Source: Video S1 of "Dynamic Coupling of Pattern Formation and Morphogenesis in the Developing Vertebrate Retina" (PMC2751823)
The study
The authors examine how cells of the developing retina acquire positions along the nasal-temporal axis, and how this relates to tissue movements while the eye forms. They combine Fgf mutants, inhibitor treatment, cell transplantation and live imaging in zebrafish embryos.

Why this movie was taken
It is part of the basic description of normal eye formation, with no experimental treatment. The embryo is Tg(-8.0cldnb:lynGFP)zf106, whose membrane-targeted GFP (green) is used as a reporter for prospective nasal retinal cells. Membrane-targeted RFP (red) is a colabel outlining cells; overlap looks yellow. The view is a cross-section through one half of the forebrain, dorsal up, lateral to the left. The optic cup has an outer layer, facing the surface ectoderm and lens, and an inner layer; its distal limit is called the ridge. Each frame is a single confocal section, 10 min apart, 17 frames, from 18 to 24 somites (ss); the printed clock (hours:minutes) runs from 0:00 to 2:40. No scale bar is given.

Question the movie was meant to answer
How are GFP-expressing and non-expressing cells arranged in the optic cup over this period, and does their arrangement, position or shape change?

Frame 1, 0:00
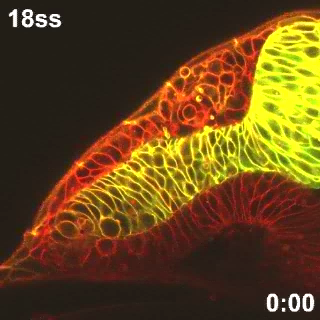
The zebrafish eye begins as an outgrowth of the forebrain: the optic vesicle flattens into two epithelial layers joined at a distal ridge, then folds into a cup beneath the lens. Other work shows that Fgf signals promote nasal identity and that retinal cells move around the rim as the cup forms. Position along the future nasal-temporal axis could therefore depend on early signalling, tissue movement or both. This unperturbed embryo tests whether cells carrying the prospective nasal reporter keep their place and shape as the eye folds.

At 18 somites the primordium is still an elongated, flattened outgrowth, continuous with the strongly GFP-expressing brain wall. The outer layer, beneath the surface ectoderm, consists of tall, tightly packed GFP-expressing cells. The opposing inner layer carries essentially only the membrane colabel, so the reporter boundary follows the interface between the layers, with no obvious mixing. Large rounded cells lie on both sides of this interface near the ridge. They are probably dividing, since neuroepithelial cells round up at the apical surface, and the two layers should face each other apically here. Elongated, GFP-negative cells between the surface and the outer layer are probably the lens placode. Reporter expression marks a current state, not yet a proven nasal fate.

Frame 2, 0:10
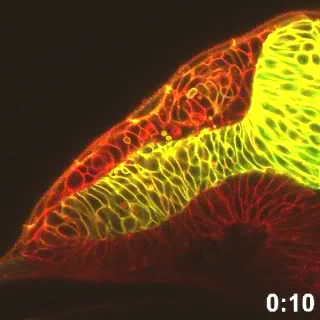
The optic primordium keeps its two reporter domains apart while cells within each layer change shape, as expected if division proceeds without mixing. The large round cells near the ridge have lost their rounded profiles, and narrower cells now occupy that place. Two or three new rounded profiles sit in the outer layer, against its interface with the inner layer. A turnover within 10 minutes at this apical face fits mitotic rounding and division, but no cleavage is captured and a small focal shift could swap some profiles.

At the ridge itself, cells fan around the bend and carry mainly the membrane colabel, so strong GFP expression fades just before the turn. The fold has not measurably deepened.

Dorsally, cells between the skin and brain have changed outline, but several still taper toward the deep common point already visible at 0:00. This rosette-like group is possibly olfactory placode, separate from the retina.

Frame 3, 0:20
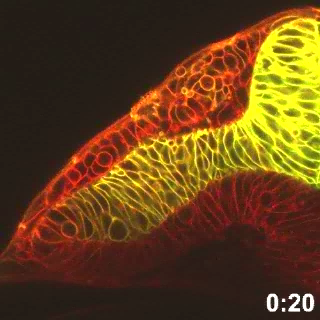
The outer layer of the optic primordium keeps dividing, probably, without losing its epithelial order. A large, nearly spherical GFP-expressing cell now sits against the inner layer, with slender neighbours around it, and a second rounded cell lies closer to the ridge. The cluster of rounded profiles seen 10 minutes ago is gone. New rounding at the same face supports the view that this is the apical surface, where neuroepithelial nuclei arrive for mitosis, although no daughter pair can be traced here.

The reporter boundary still follows the interface between layers, and cells at the bend remain GFP-poor. So 20 minutes of cell-shape turnover has produced no visible mixing, and the cup has not clearly deepened.

In the possible olfactory placode, large round profiles have appeared, one crossed by a membrane line that could be a new division plane, but neighbouring cells still taper to the same deep point. The rosette-like order therefore probably outlasts divisions inside it. Cell outlines in the brain wall also changed wholesale and GFP dimmed slightly everywhere, so a small focal shift probably explains part of this.

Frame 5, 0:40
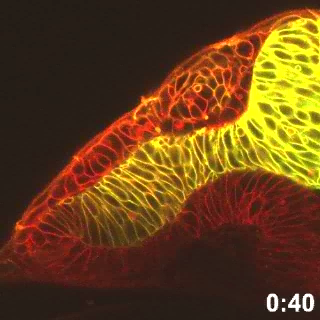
The primordium is beginning to bend more sharply at the ridge, probably as cells there become wedge-shaped. The GFP-poor cells at the distal end of the outer layer now fan from a broad base beneath the surface tissue toward one narrow apical point at the interface, and inner-layer cells radiate from nearly the same place. The fan was already forming at 0:30. Apical narrowing, basal spreading or cells moving around the ridge could each produce it, and this section cannot separate them.

The reporter boundary has also withdrawn from the ridge, by somewhat more than half the diameter of a rounded cell at the apical face. Cells near the bend still carried intermediate GFP at 0:20; the same place is now held by GFP-poor cells, so the boundary crosses the outer layer there instead of following the interface to its tip. GFP-poor cells arriving around the rim would give this, but so would fading of weak reporter or a small change of focus. No GFP-positive cells appear scattered in the inner layer.

Both large round cells in the outer layer were gone within 10 minutes, leaving slender cells spanning the layer, as expected if they re-elongated after mitosis, and the layer's apical face bulges a little more toward the inner layer. Lens placode cells have also lost their round profiles and are now taller and curved, suggesting they are thickening into a lens primordium.

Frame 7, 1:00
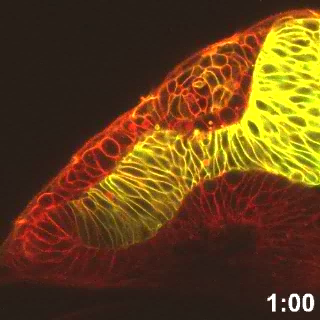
The ridge cells are organising into a continuous epithelial turn linking the two layers, which the cup needs if it is to deepen. At 0:40 they were a loose fan with small profiles at the tip. By 1:00 long, GFP-poor cells curve around the tip, still converging on one apical point at the interface. This fits wedge-shaping, but cells moving around the bend would look similar.

The reporter boundary stays just proximal to this turn and is now sharper, with GFP-poor cells directly beside GFP-expressing columnar ones. After withdrawing from the ridge between 0:20 and 0:40 it shows no clear further shift, so any movement around the rim has slowed or is too small to detect over 20 minutes. Such movement would push the boundary along the layer as a whole; it would not need cells to cross it.

The inner layer now has large rounded profiles against the interface, nearer the brain, consistent with mitosis at its apical face too. One GFP-negative lens placode cell has also rounded up, possibly to divide. The placode has not clearly thickened since 0:40, so my suggestion of lens thickening remains tentative.

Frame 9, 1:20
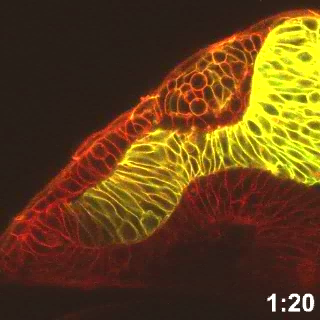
Cells across the outer layer are still entering division, probably, while the layer begins to curve around the lens placode. At 1:10 its apical face was lined with slender cells; by 1:20 two large, rounded GFP-expressing cells sit there side by side. Both keep the reporter and their place in the layer, so division need not scatter cells across the boundary.

The placode now shows a row of narrow, upright cells. Its rounded cell persisted to 1:10, and two smaller profiles now lie nearby, possibly its daughters. This strengthens the case for a columnar lens placode. Beneath it, several retinal cells taper basally toward a shallow notch, which could mark early basal constriction, a shape change implicated in zebrafish cup folding in other work (PMC5110244).

The GFP-expressing domain is being shortened along its apical face from both ends. The apical end of the reporter boundary has moved about half a rounded-cell diameter farther from the fold, while its basal end stays put, so the boundary tilts. The corner where the layer meets the stalk has meanwhile advanced a similar distance toward the ridge. At the ridge, GFP-poor cells are more oblique and no longer converge cleanly on one apical point, so the orderly fan at 1:00 was partly transient or section-dependent. No mixing is visible. Rim movement and compaction of the GFP-expressing cells would both fit.

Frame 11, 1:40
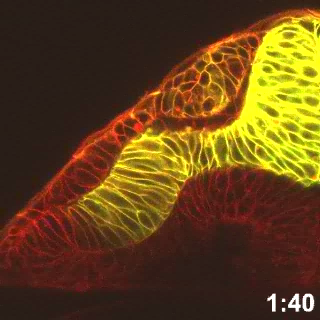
The outer layer is returning from mitosis to a columnar epithelium, and it keeps its reporter pattern. Of the two rounded GFP-expressing cells at its apical face, one was gone by 1:30, while the other became nearly spherical. By 1:40 an oval, narrower cell occupies that place, consistent with division or re-elongation, though no daughters can be traced.

At the ridge, GFP-poor cells are again long and slender, converging apically beside the GFP-expressing columns. The fan's return favours wedge-shaping as a recurring feature, without excluding rim movement. The boundary has not clearly shifted, and no mixing is visible.

Where the outer layer meets the stalk, small jumbled profiles have given way to aligned columns that bunch toward an apical notch. The corner between retina and stalk is therefore probably forming as a fold, although a slight focal change could sharpen it. The lens placode's paired profiles persisted to 1:30, then gave way to broad columnar cells, and it still fits closely against the retina's concave basal face. At its dorsal edge, a compact, RFP-rich body is again in view after being absent at 1:20. Similar bodies lay there from 0:00 to 1:10, so it is possibly cell debris passing through the section and need not be a new death.

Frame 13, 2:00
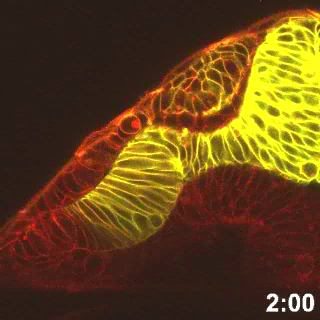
The outer layer is packing into slender, nearly parallel columns while keeping its reporter pattern. Cells where it meets the stalk arch around the corner and converge tightly on an apical crease, so this end is bending too, not only the ridge. The crease has crept a little farther toward the ridge while the reporter boundary has not clearly moved, so the GFP-expressing block is now shortening mainly from its stalk end.

Two rounded GFP-expressing profiles now lie at or near the apical face where the oval cell was at 1:40. They could be its daughters, but no cleavage was captured. In the GFP-negative inner layer near the ridge, large round cells have appeared close to the interface by 2:00, and another rounded cell sits at the corresponding face of the GFP-expressing brain wall. This fits apical mitosis in both domains.

At the lens placode's dorsal edge, the RFP-rich body was compact through 1:50 but now lies inside a large round membrane profile. This probably reflects a neighbour engulfing debris, although a swollen dying cell would look similar. In the possible olfactory placode, cells still point toward the deep point seen since the start, and the membranes there have become richer in GFP.

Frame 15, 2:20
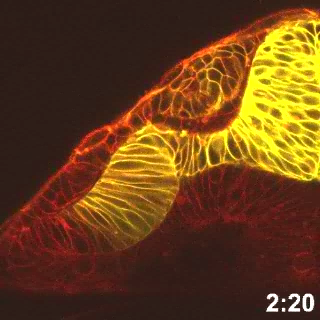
The outer layer is settling back into a nearly uniform columnar epithelium while its curvature and reporter pattern hold. The rounded GFP-expressing profiles at its apical face had faded into the columns by 2:10 and none is obvious at 2:20. Slender columns now reach a smooth, convex apical border, as expected if the cells finished mitosis and re-elongated. GFP dims relative to the colabel between 2:10 and 2:20, but equally in the brain wall, so this is an imaging change and not loss of the nasal reporter.

At the ridge, GFP-poor cells broadened at 2:10 and then lengthened again. The inner-layer cells lost their round profiles by 2:10, yet at 2:20 a long GFP-poor cell arches across the hinge, with a broad, rounded end toward the inner layer. The boundary beside these cells shows no clear shift, so cell shape changes faster than boundary position.

Where the outer layer meets the stalk, the dense apical bunching has loosened, but the crease itself persists with cells arched around it, so the corner is a lasting fold.

The RFP-rich body and its enclosing profile vanished by 2:10, too quickly to tell clearance from movement out of the section. Nearby, a flattened surface cell now bulges outward, with no traceable link to that body.

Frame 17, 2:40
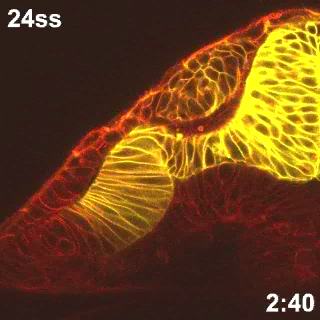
The outer layer is now bending sharply beside the lens placode, probably through basal constriction. The gently concave basal face of 2:20 has gained a distinct corner by 2:40, at the basal end of the reporter boundary, where GFP-expressing columns taper together and broaden toward their convex apical border. The placode bulges more roundly into this corner. The wedge shape fits the basal narrowing and apical widening measured in other work (PMC5380436), although pressure from the placode or rim movement could contribute. The shallow notch of 1:20 lay farther toward the stalk, so this is a different bend.

The opposite, apical side is folding too. The crease between retina and stalk is at its sharpest, with stalk cells curling into it.

GFP-poor ridge cells now curl around a large rounded cell, possibly in mitosis. The reporter boundary still lies just proximal to them, with no scattered GFP-expressing cells in the inner layer. By 24 somites the two populations therefore remain unmixed as their epithelium folds, but individual neighbours were not followed and coordinated movement cannot be excluded.

In the stalk, a cluster of small rounded membrane profiles appeared among columns at 2:30 and collapsed into an irregular, GFP-rich clump by 2:40. This suggests a cell fragmenting by apoptosis, though death was not assayed.

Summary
The optic primordium is a two-layered epithelium that bends into a cup while its cells divide, change height and carry an early regional identity. At 0:00 GFP-expressing cells fill the outer layer almost to the ridge, and GFP-negative cells form the inner layer. Large rounded cells come and go at the facing surfaces (0:00, 0:20, 1:20, 2:00), consistent with apical mitosis that leaves the epithelium intact.

The rearrangement has two phases. Up to about 1:20 the apical end of the reporter boundary withdraws from the ridge by roughly one rounded-cell diameter, mainly between 0:20 and 0:40 and again from 1:00 to 1:20, while its basal end moves less. GFP-poor cells fan around the ridge and hold the distal outer layer. After 1:20 the boundary is nearly stationary, but the apical corner between retina and stalk keeps advancing, by just over one rounded-cell diameter in all from 1:00 to 2:40. The apical face of the GFP-expressing domain shortens by roughly 30% from 1:00 to 2:40, and its cells grow modestly taller over the movie, becoming slender columns by 2:00. By 2:40 they converge basally at a corner beside the rounding lens placode, and the stalk crease is at its sharpest.

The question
The movie answers arrangement and shape clearly, but position only partly. GFP-expressing cells begin as a long outer sheet opposite a GFP-negative inner layer (0:00) and end as a compact block of tall columns (2:00, 2:40). GFP-poor cells come to occupy the distal outer layer (compare 0:00, 1:20 and 2:40), without visible intermingling.

The simplest reading is that inner-layer cells move around the ridge while prospective nasal cells compact. No cell was followed around the bend here, so fading of weak reporter, growth of GFP-poor cells already at the ridge, or focal drift could contribute. Other evidence favours movement: in the study's second movie a labelled outer-layer clone recedes from the ridge between 18 and 21 somites, and later work tracked cells flowing around the rim into the lens-facing layer (PMC4337729), by active collective migration (PMC5380436). Nasal fate was not tested here, although other work uses this reporter as a nasal marker (PMC4712879).

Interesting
1. GFP-expressing cells taper basally at the corner beside the lens placode (2:40). The notch of 1:20 lay farther toward the stalk, so bending may not be one steadily deepening fold. Basal constriction is a good candidate, since basal areas shrink in this layer at these stages in other work (PMC5380436). Confidence is moderate, because placode pressure or movement around the ridge could also bend the layer. Image basal actomyosin, cut it locally with a laser, and ablate the placode.

2. The possible olfactory placode gains membrane GFP from about 1:10. Its GFP rises by about half relative to the brain wall by 2:10, while the colabel falls only slightly, so fading alone does not explain it. Its cells point to a common deep point from the start, so order precedes the gain; its cells may be switching on the cldnb reporter as they become epithelial. Confidence is moderate to high for the signal in this section and low for the cause. Quantify GFP in volumes with an olfactory marker and apical-junction labelling.

3. The GFP-rich clump in the stalk (2:30 to 2:40) could be a dying cell. RFP-rich bodies at the lens placode's edge are present from 0:00 and come and go, one lying inside a round profile at 2:00, so they could be debris handled by neighbours. Confidence is low. Test with a live caspase reporter, faster volumetric imaging and caspase inhibition.

